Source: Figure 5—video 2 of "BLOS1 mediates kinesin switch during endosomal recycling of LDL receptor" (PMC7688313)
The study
The authors study how the LDL receptor is carried back to the cell surface in liver cells, and test the parts played by the protein BLOS1 and by kinesin motors that move cargo along microtubules.

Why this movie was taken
It accompanies experiments with KIF3B-R, a rigor mutant of the kinesin-2 motor KIF3B; rigor mutants bind microtubules but cannot move along them. Living Hep G2 cells (human liver cell line) were incubated with Dextran-TMR (molecular weight 10,000; red-orange) to label lysosomes. Left panel, "Control": non-transfected cells. Right panel, "KIF3B-R": cells transfected with KIF3B-R-GFP (green). One image per second; the printed clock (apparently min:s) runs from 00:00 to 03:57. Boxed areas are later enlarged and cover the original pictures; the last frame shows no visible green. Scale bars: 10 µm at first, 5 µm in the enlarged views; magnification differs slightly between left and right.

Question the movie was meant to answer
How do dextran-labelled lysosomes behave over time in cells expressing KIF3B-R compared with control cells?

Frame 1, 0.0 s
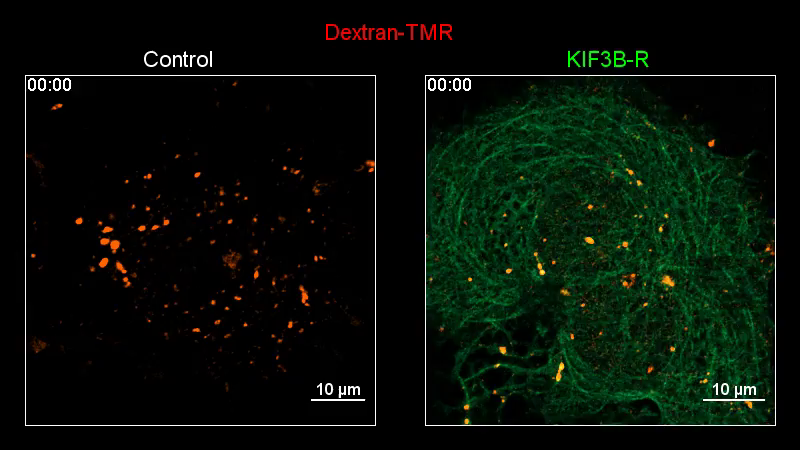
Liver cells take up fluid by endocytosis and deliver its contents to lysosomes, so the dextran, which lysosomal enzymes digest poorly, accumulates there and marks these organelles (some late endosomes are probably labelled too). Lysosomes travel along microtubules: dynein generally pulls them toward the cell centre, while kinesins carry them outward. KIF3B works with KIF3A and the adaptor KAP3 as kinesin-2, a motor that normally steps toward microtubule plus ends.

The rigor mutant grips the track but cannot step. It could tether cargo to microtubules or obstruct other motors, and the movie tests whether lysosomes still move when it is present.

At the start, KIF3B-R-GFP already decorates a dense network of curved filaments, as expected for a motor locked onto microtubules; the filaments sweep around the cell body and run into thin processes. Lysosomes are scattered through this network, and several sit along the processes or line up in short rows, consistent with attachment to tracks. Many have a yellowish tint, which could be motor signal at the lysosomes or underlying filaments. A dextran-rich lysosome just outside the network almost lacks it, so dextran bleed-through is unlikely to be the main cause. Control lysosomes are also dispersed, with a group of larger ones to one side. Position alone cannot reveal transport, so this frame provides only the baseline.

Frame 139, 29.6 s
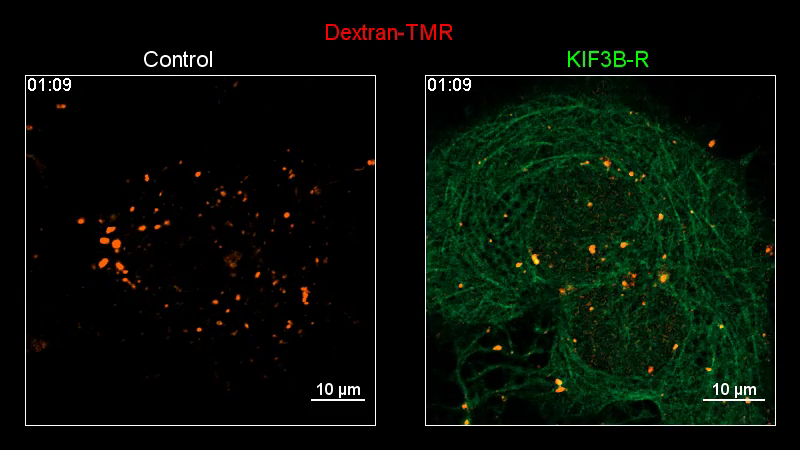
Most lysosomes in both cells hold their places over this minute or so of clock time, yet the KIF3B-R cell already supports fast, directed transport. One small lysosome follows the curved filaments along the upper nucleus's edge for about 9 µm between 00:14 and 00:34, another runs about 8 µm through the cytoplasm outside that nucleus between 00:18 and 00:30, and a third covers 7–8 µm beyond the lower nucleus by 00:34 before stopping. Sustained speeds of roughly 0.4–0.7 µm/s and smooth paths fit working microtubule motors, so dynein or other kinesins can move cargo while KIF3B-R sits on the tracks.

Other cargo is nearly still. The large lysosome overlying the upper nucleus drifts only about a micrometre, probably through tethering or opposing pulls, and an elongated pair near the thin processes resolves into two rounded, touching bodies. The KIF3B-R-decorated network keeps its overall layout, consistent with tightly bound motor.

Pausing is ordinary in the control too: its large lysosomes barely move, and smaller ones mostly shift a micrometre or less. Lysosomes in the KIF3B-R cell move farther, on average about 0.6 µm in 10 s against 0.2 µm in the control, so nothing yet suggests that the mutant slows them.

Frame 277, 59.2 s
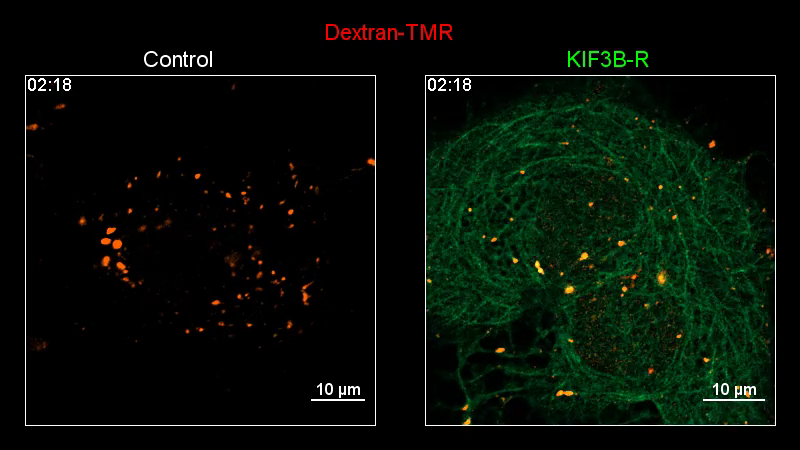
KIF3B-R still has not halted lysosomes: many jostle and pivot around near-fixed positions, while others make runs of about 3–4 µm. Beside the lower edge of the upper nucleus, an elongated body draws out at one end just after 02:00, and by about 02:07 a small lysosome stands apart from it. The small one reaches about 4 µm away by 02:16 and stops. It could be a vesicle pulled off by a motor, or a neighbour that had been touching and then left.

The touching pair near the thin processes swings from upright to lying flat over roughly a minute of clock time, yet shifts only about 2 µm and never separates. The two bodies are probably adhered or held on neighbouring tracks while motors or cytoplasmic forces turn them; fusion is not evident. The large lysosome over the upper nucleus creeps another 1–2 µm, far too slowly for an uninterrupted motor run. The group along that nucleus's edge has dispersed or left focus.

In the control, the large lysosomes stay put and only a few small ones travel more than a micrometre or two. In both cells, lysosome size or local attachment probably sets who moves, but the small lysosomes of the KIF3B-R cell remain the more mobile: twelve followed ones cover over 2 µm within 10 s, against two in the control.

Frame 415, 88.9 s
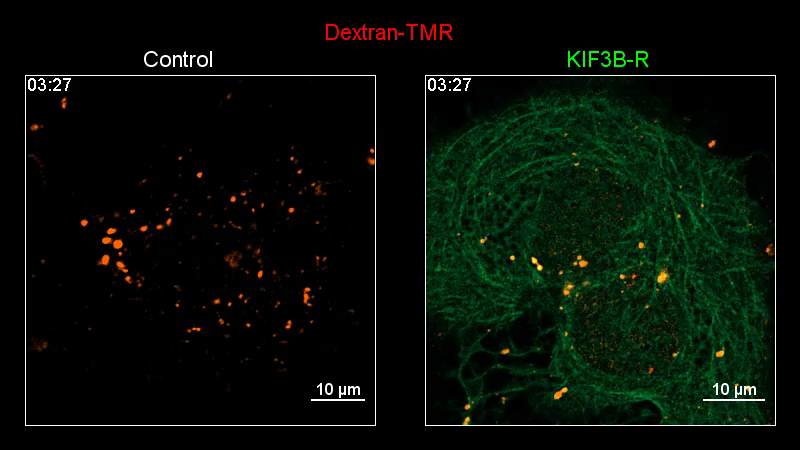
Several lysosomes make sustained runs in the KIF3B-R cell. A small one over the upper nucleus stays put until about 02:57, then travels some 8–9 µm to reach the large lysosome by 03:27, averaging about 0.3 µm/s. A larger one moves about 5–6 µm along that nucleus's side between 02:23 and 02:43, pauses, then turns back for 2–3 µm. A third follows the nucleus's upper edge for about 7 µm between 02:57 and 03:24. These directed paths indicate motor transport; dynein is a plausible driver for the first, which heads toward the lysosome cluster between the nuclei, although microtubule polarity is not visible. A lysosome near that cluster shifts about 4 µm, mostly between 02:36 and 03:04, then stops. This stop-and-go pattern fits alternating motor engagement and tethering.

The large lysosome over the nucleus settles early and then holds its place. The touching pair swings from flat to diagonal without separating, and a compact body between the nuclei resolves into smaller ones, suggesting a loosening cluster.

In the control, the large lysosomes again stay put while smaller ones change position or focus, and no followed lysosome covers 2 µm within 10 s, against eleven in the KIF3B-R cell.

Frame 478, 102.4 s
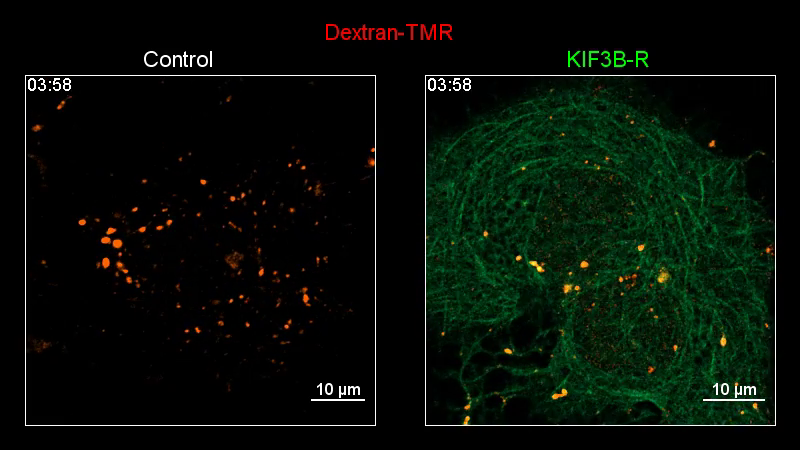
Lysosomes in the KIF3B-R cell still mix long pauses with directed runs, and no arrest relative to control has appeared. The small lysosome that reached the larger one at the upper nucleus's lower edge overlaps it around 03:30. A small body then emerges on the far side and covers about 4 µm by 03:38 (roughly 0.4–0.5 µm/s), stopping beside the cluster between the nuclei. It is probably the same lysosome continuing past an obstacle, although an exchange of identities at the contact cannot be excluded. A second small companion leaves in another direction and reaches the elongated body beside the nucleus, about 5 µm away, by 03:47–03:54. Neighbours departing on different paths fit transport along separate tracks.

Other cargo moves much more slowly. An elongated lysosome beside the lower nucleus turns upright while creeping about 2 µm over 31 s of clock time, which suggests intermittent pulling against a tether or crowding. The rounded lysosomes hold their places.

In the control, the large group stays anchored while smaller ones shift a micrometre or two. KIF3B-R bound along the tracks therefore does not broadly block lysosome traffic here; the average 10 s movement in the KIF3B-R cell (about 0.4 µm) is still larger than in the control (about 0.2 µm).

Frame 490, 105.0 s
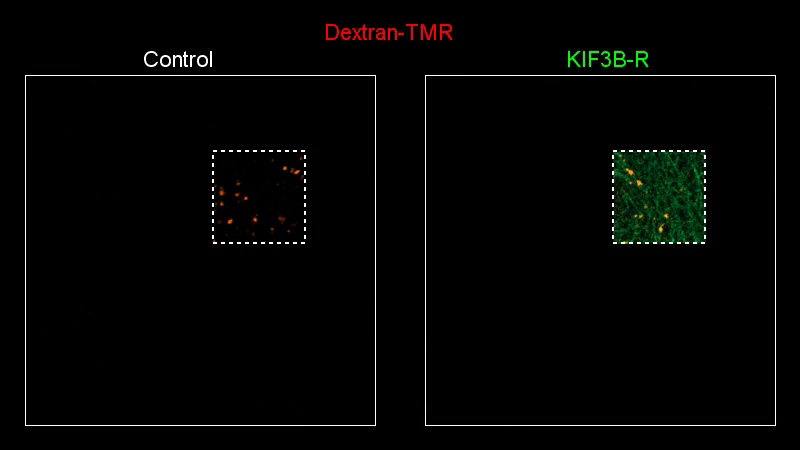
No new cell behaviour occurs here: the recording returns from 03:58 to 00:00 to isolate one patch of each cell, so the sudden change in lysosome positions is a restart, not transport.

The jump does allow a start-to-end comparison. In the KIF3B-R cell, the patch spans the edge of the upper nucleus and the adjoining cytoplasm, where about eight mostly small lysosomes lie on a dense KIF3B-R-decorated network at the start. By 03:58 almost none remain in that patch, so these lysosomes probably moved away or left the focal plane. Either way, the rigor motor did not hold them all there for four minutes. The matching control patch keeps several small lysosomes at both times, though in different places, so turnover is not obviously greater without the mutant.

These small lysosomes have been the more mobile class, making this a useful place to look for motor-driven runs. Endpoints alone cannot give their paths or speeds.

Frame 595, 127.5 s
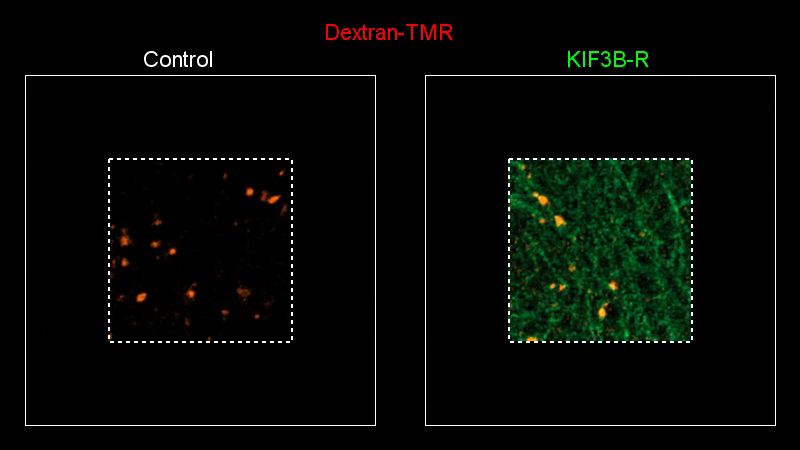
The cells do nothing new here: the same patches from 00:00 are held still while they are shifted and enlarged, and every lysosome keeps its position relative to its neighbours. No transport can be read from this interval.

The magnified starting state does clarify the arrangement. In the KIF3B-R cell, about ten lysosomes, from barely resolved spots to larger bodies, lie within a fine mesh of KIF3B-R-decorated filaments. Some are paired or have small side projections, which could be touching neighbours, docking, or short tubules drawn out by motors; a still image cannot separate these. One lysosome borders a small gap in the motor signal, probably where an unlabelled organelle excludes microtubules. The mesh is so dense that overlap with lysosomes is expected by chance, so contact alone does not show that the rigor motor holds them.

Control lysosomes are similarly small and scattered, making the two patches a reasonable starting pair for comparing movement.

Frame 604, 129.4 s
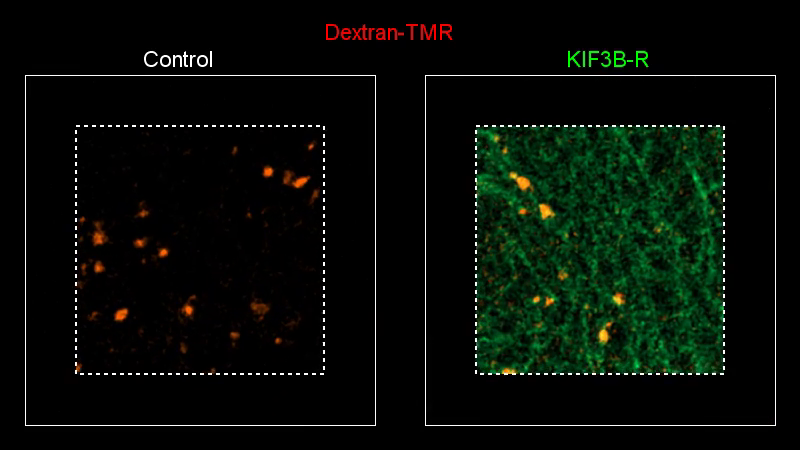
The cells still do nothing new: the patches from 00:00 are only being enlarged further, and every lysosome keeps its place relative to its neighbours and to the KIF3B-R-decorated filaments, so neither transport nor pausing can be read here.

The larger view adds one detail about the starting state. In the KIF3B-R cell, several lysosomes form a loose diagonal row in one corner of the patch, which could mean they share a microtubule path, although no single filament can be followed beneath them all. One of these has an angular outline, which may reflect pulling at several points or simply small lysosomes too close to resolve. Control lysosomes also include irregular and closely paired bodies, so these shapes are not specific to the rigor motor. Whether the row is a route in use or a set of tethered lysosomes can only be judged once time runs again.

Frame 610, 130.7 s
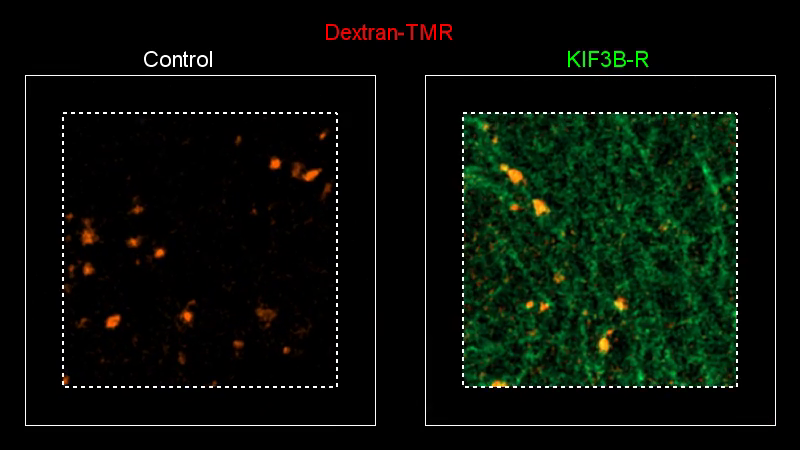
The cells again do nothing new: the 00:00 patches are still being enlarged, and every lysosome keeps its place relative to its neighbours and to the KIF3B-R-decorated filaments. No movement, pausing or tethering can be read from this interval.

The closer view bears on whether the rigor motor sits on lysosomes. The lysosomes in the KIF3B-R cell differ in how much motor signal overlaps their dextran: the rounded one beside the gap in the mesh and the angular one in the row carry the most, while another, dextran-rich body in the row barely exceeds the mesh around it. The overlap therefore does not simply follow dextran load; it probably reflects underlying filaments, some motor on or near the membrane, or both. No motor-rich rim stands out around any lysosome. Most of the visible KIF3B-R appears to be on the filament network, which fits the mutant gripping microtubules, but does not exclude a few motors linking lysosomes to them.

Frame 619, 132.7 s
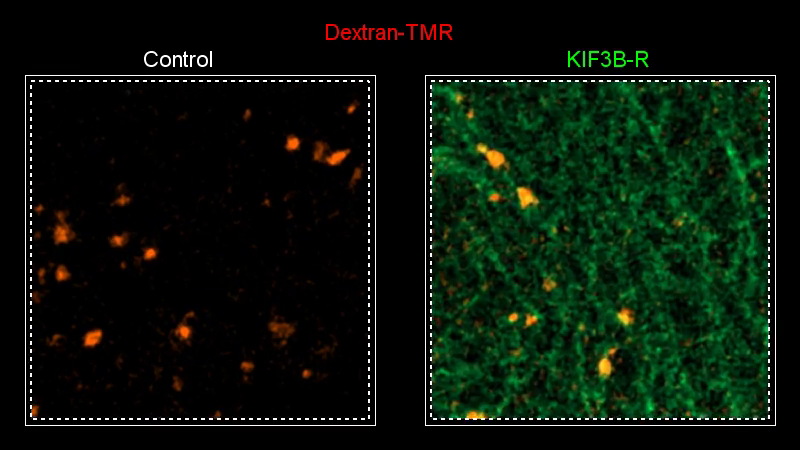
The cells again do nothing new: the patches from 00:00 finish enlarging, and every lysosome keeps its place relative to its neighbours and to the KIF3B-R-decorated filaments. No transport, pausing or tethering can be read here.

The nearly full view shows that KIF3B-R is unevenly spread over its tracks. Most of it forms a fine mesh, but a short, straight segment with a side branch near one edge of the patch is clearly brighter, probably where several microtubules run together or cross, or where more motor has bound. Only faint dextran specks lie beside it, while the larger lysosomes sit elsewhere in the mesh, some near other bright filaments in the corner with the diagonal row. If the rigor motor simply captured lysosomes wherever it was densest, they should gather along such segments. This single moment gives no clear sign of that, though so few lysosomes cannot rule it out.

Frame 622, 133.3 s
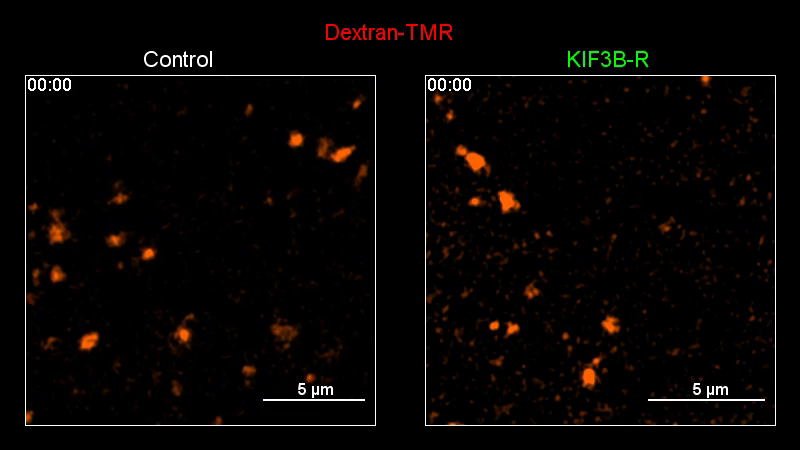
The cells do nothing new: at 00:00, the KIF3B-R signal is taken away and every lysosome stays in place, so the lost filaments are not microtubules coming apart or the motor letting go.

Dextran alone shows the lysosomes with the same outlines, including the angular one in the diagonal row and the paired bodies, so the motor signal was not creating these shapes. The bright branched segment near the patch edge leaves no matching dextran trace, which argues against strong GFP bleed-through there and supports the earlier reading that no large lysosome sat on it. The yellow tint did not track dextran content either: another dextran-rich body in the row was among the least tinted, while the rounded one beside the gap was strongly tinted. Bleed-through in either direction is therefore a poor explanation for all of the overlap, leaving filaments beneath the lysosomes or motor near their membranes, which this resolution cannot separate.

Faint specks are commoner than in the control patch; they could be small endosomes, but noise or contrast is equally likely.

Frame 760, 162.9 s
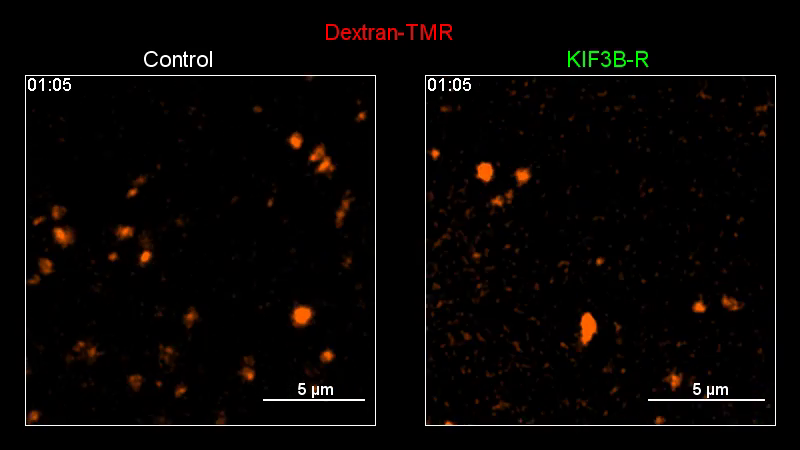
Lysosomes in the KIF3B-R patch run, shuttle, pivot and pause, so the rigor motor has not pinned them. The clearest run belongs to a small lysosome that crosses the patch for about 8 µm between 00:18 and 00:30, at roughly 0.7 µm/s, then slows and creeps: a speed well within the range of working motors.

The angular lysosome of the diagonal row becomes more compact and leaves, travelling about 2 µm by 00:19. It lingers until about 00:41, then returns about 2 µm toward the row by about 00:55. This reversal weakens the idea that the row is firmly tethered and fits alternating opposing motors.

The large lysosome creeps about 2 µm in the first 19 s, then stays put while turning upright, flat and upright again, as if held by an attachment but pulled from several sides. Its early enlargement could be merging, close apposition or a focus change.

Most control lysosomes jostle within about a micrometre, but one elongated body slides about 1.5 µm and back, and another enters and travels nearly 3 µm after 00:50. A diffuse body gradually becomes compact and bright, probably by coming into focus. The faint specks in the KIF3B-R cell change from frame to frame, favouring noise over endosomes.

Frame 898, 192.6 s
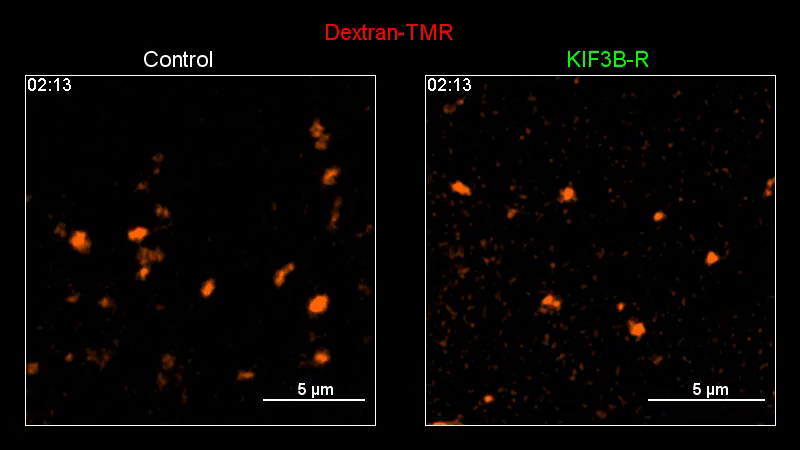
Control lysosomes also make long excursions with reversals. An elongated lysosome probably moves about 3 µm to the large control body between 01:27 and 01:39 (roughly 0.3 µm/s), then returns by 02:13. This fits opposing motors taking turns, perhaps around a brief contact; its stretched form could be a tubule or blur. In other work, vesicles carrying only dynein complexes and a kinesin reverse in this way without further regulators (PMC10662051).

With KIF3B-R, the once-angular lysosome that came back toward the diagonal row stays nearly still until 01:51, then sets out again, moving about 2.5 µm by 02:13, while an elongated neighbour creeps about 1 µm the opposite way. Neighbouring cargo is therefore moved independently, rather than carried by a common cell drift.

The large lysosome rounds up, then by 02:02 only a diffuse patch remains, and by 02:13 an irregular body lies there, with a compact one about 4 µm away. Focus changes are likelier than fission, because the compact body first appears blurred in place. Neither cell shows arrest.

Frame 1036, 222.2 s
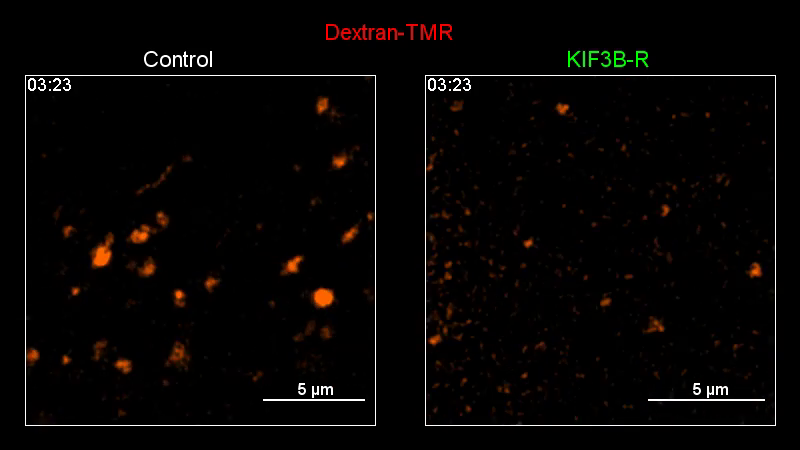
Lysosomes in the KIF3B-R patch make clear runs with reversals before most bright ones fade by 03:23. The once-angular lysosome sets off again and covers nearly 4 µm by 02:26, turns, reaches another spot by 02:30, pauses, then heads back and dims around 02:46. The large lysosome, blurred at 02:13, comes back into focus and runs 5–6 µm toward the former diagonal row by 02:43, its fastest part at about 0.5 µm/s. It holds until 02:59, reverses for 2–3 µm, and then blurs where it stands by about 03:10. Run, pause and reversal in a single lysosome show that motors still move even large cargo here, and the final blur points to a change of depth rather than exit from the patch.

Not all cargo is mobile: one small lysosome stays within about 0.7 µm throughout, another shuttles about 1 µm back and forth, and the compact body swings in and out of focus within about 1.5 µm, fitting a local tether or opposing motors.

In the control, the left-hand large lysosome creeps about 1.5 µm, then stops. A thin, beaded dextran line 2–3 µm long becomes clearer beside the nearby cluster, possibly a lysosomal tubule or small vesicles sharing a microtubule.

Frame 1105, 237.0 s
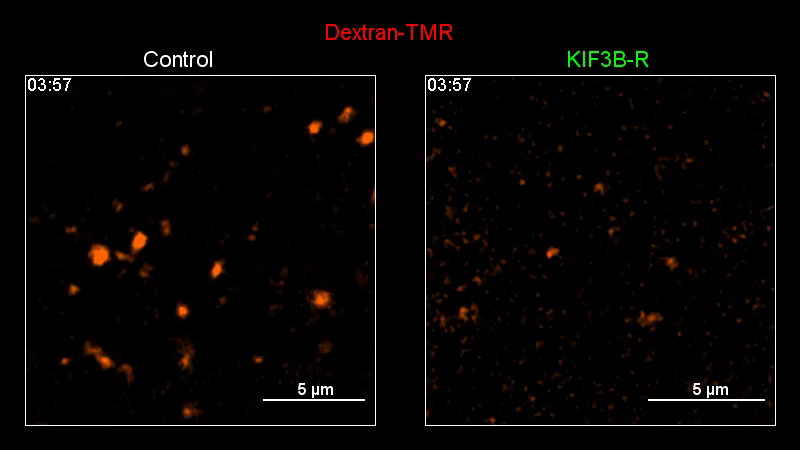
Vertical movement or focus drift explains much of the emptying in the KIF3B-R patch. One body that had been only a dim blur sharpens into a bright, compact lysosome by 03:34–03:40, then blurs by 03:57, all within about 0.7 µm of the same spot. Its lateral stability fits a tether, while a small neighbour creeps about 1 µm over 34 s; no long run is clear there.

The control now shows a directed run: a small vesicle follows a curved path of about 4 µm between 03:29 and 03:44, at roughly 0.25 µm/s, passing the left-hand large body, which stays put. One lysosome near the patch edge shifts almost 1 µm in 5 s and then slows, and another pauses until about 03:45 before a short hop. A chain of dextran spots on the other side of the large body draws into a line of about 2–3 µm, breaks up, and partly re-forms along the same path, favouring small vesicles sharing a track, although a tubule breaking up remains possible.

By the end, the rigor motor has shown no arrest of lysosomes. Over the whole recording they moved more in the KIF3B-R cell than in this control, about 0.6 against 0.2 µm per 10 s on average, but one cell of each kind cannot show that the mutant causes the difference.

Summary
Liver cells store swallowed dextran in lysosomes, which microtubule motors move in runs broken by pauses. The rigor motor KIF3B-R grips microtubules without stepping, and from 0.0 s it decorates a dense, curved network whose overall layout persists to clock 03:58 (102.4 s). Lysosomes move amid this network in a stop-and-go way. Many jostle or pivot, but several make runs of 4–9 µm at about 0.3–0.7 µm/s, as expected for active motors: along the edge of the upper nucleus and through the outer cytoplasm in the first 35 s of clock time, and over the upper nucleus from about 02:57. A large lysosome over that nucleus creeps only about 4 µm overall. In the control, large lysosomes stay nearly fixed and smaller ones mostly shift a micrometre or two. From 105.0 s the movie enlarges a patch of each cell and replays it. There, lysosomes run, pause, pivot and reverse in the KIF3B-R cell, with fewer and shorter excursions in the control. The KIF3B-R patch loses most bright lysosomes by 03:57 (237.0 s), largely through vertical movement or focus drift.

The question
Dextran-labelled lysosomes in the KIF3B-R cell remain mobile, with pauses, pivots, reversals and directed runs. They are not slower than in this control: followed lysosomes move on average about 0.6 µm in 10 s against 0.2 µm, and 39 against 4 cover over 2 µm within 10 s. The rigor motor therefore causes no arrest, and lysosomes can probably use dynein or other kinesins, such as kinesin-1 recruited through Arl8 and SKIP (PMC3240744). By contrast, the authors describe recycling endosomes as impaired in KIF3B-R cells in a companion movie, which would make the effect selective for cargo. The movie answers this partly. The whole-cell view (0.0–102.4 s) shows the runs, and the replay (133.3–237.0 s) shows the reversals. It cannot show that KIF3B-R speeds lysosomes: there is one field per condition, the noisier KIF3B-R signal inflates small displacements, and cells may simply differ; lysosomes in a companion cell with another rigor kinesin, KIF13A-R, were intermediate. The control lacks GFP, so effects of expression itself are uncontrolled.

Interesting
1. In the KIF3B-R cell, two touching lysosomes near the thin processes swing through different angles for minutes without separating (29.6–102.4 s). They may be docked to each other while motors pull from several sides. Confidence in the pairing is good, in docking low. A membrane marker with fast 3D imaging, or depletion of tethering proteins, would test it.

2. Lysosomes in the KIF3B-R cell make more runs than those in the control (0.0–102.4 s). Occupying kinesin-2 sites might free cargo from opposing pulls, but cell-to-cell variation is at least as likely. Confidence in the difference between these two cells is good, in a mutant effect low. Tracking many GFP-only, wild-type KIF3B and KIF3B-R cells would test it.

3. Two nuclear regions lie within what looks like one KIF3B-R-decorated cell (0.0 s), and companion cells expressing KIF3B-R or KIF13A-R also seem to show two. Binucleate liver cells occur normally, and KIF3B has been linked to mitosis (PMC7851081), but two adjoining transfected cells are possible. Confidence is low. Membrane staining, then counts against GFP-only cells, would test it.

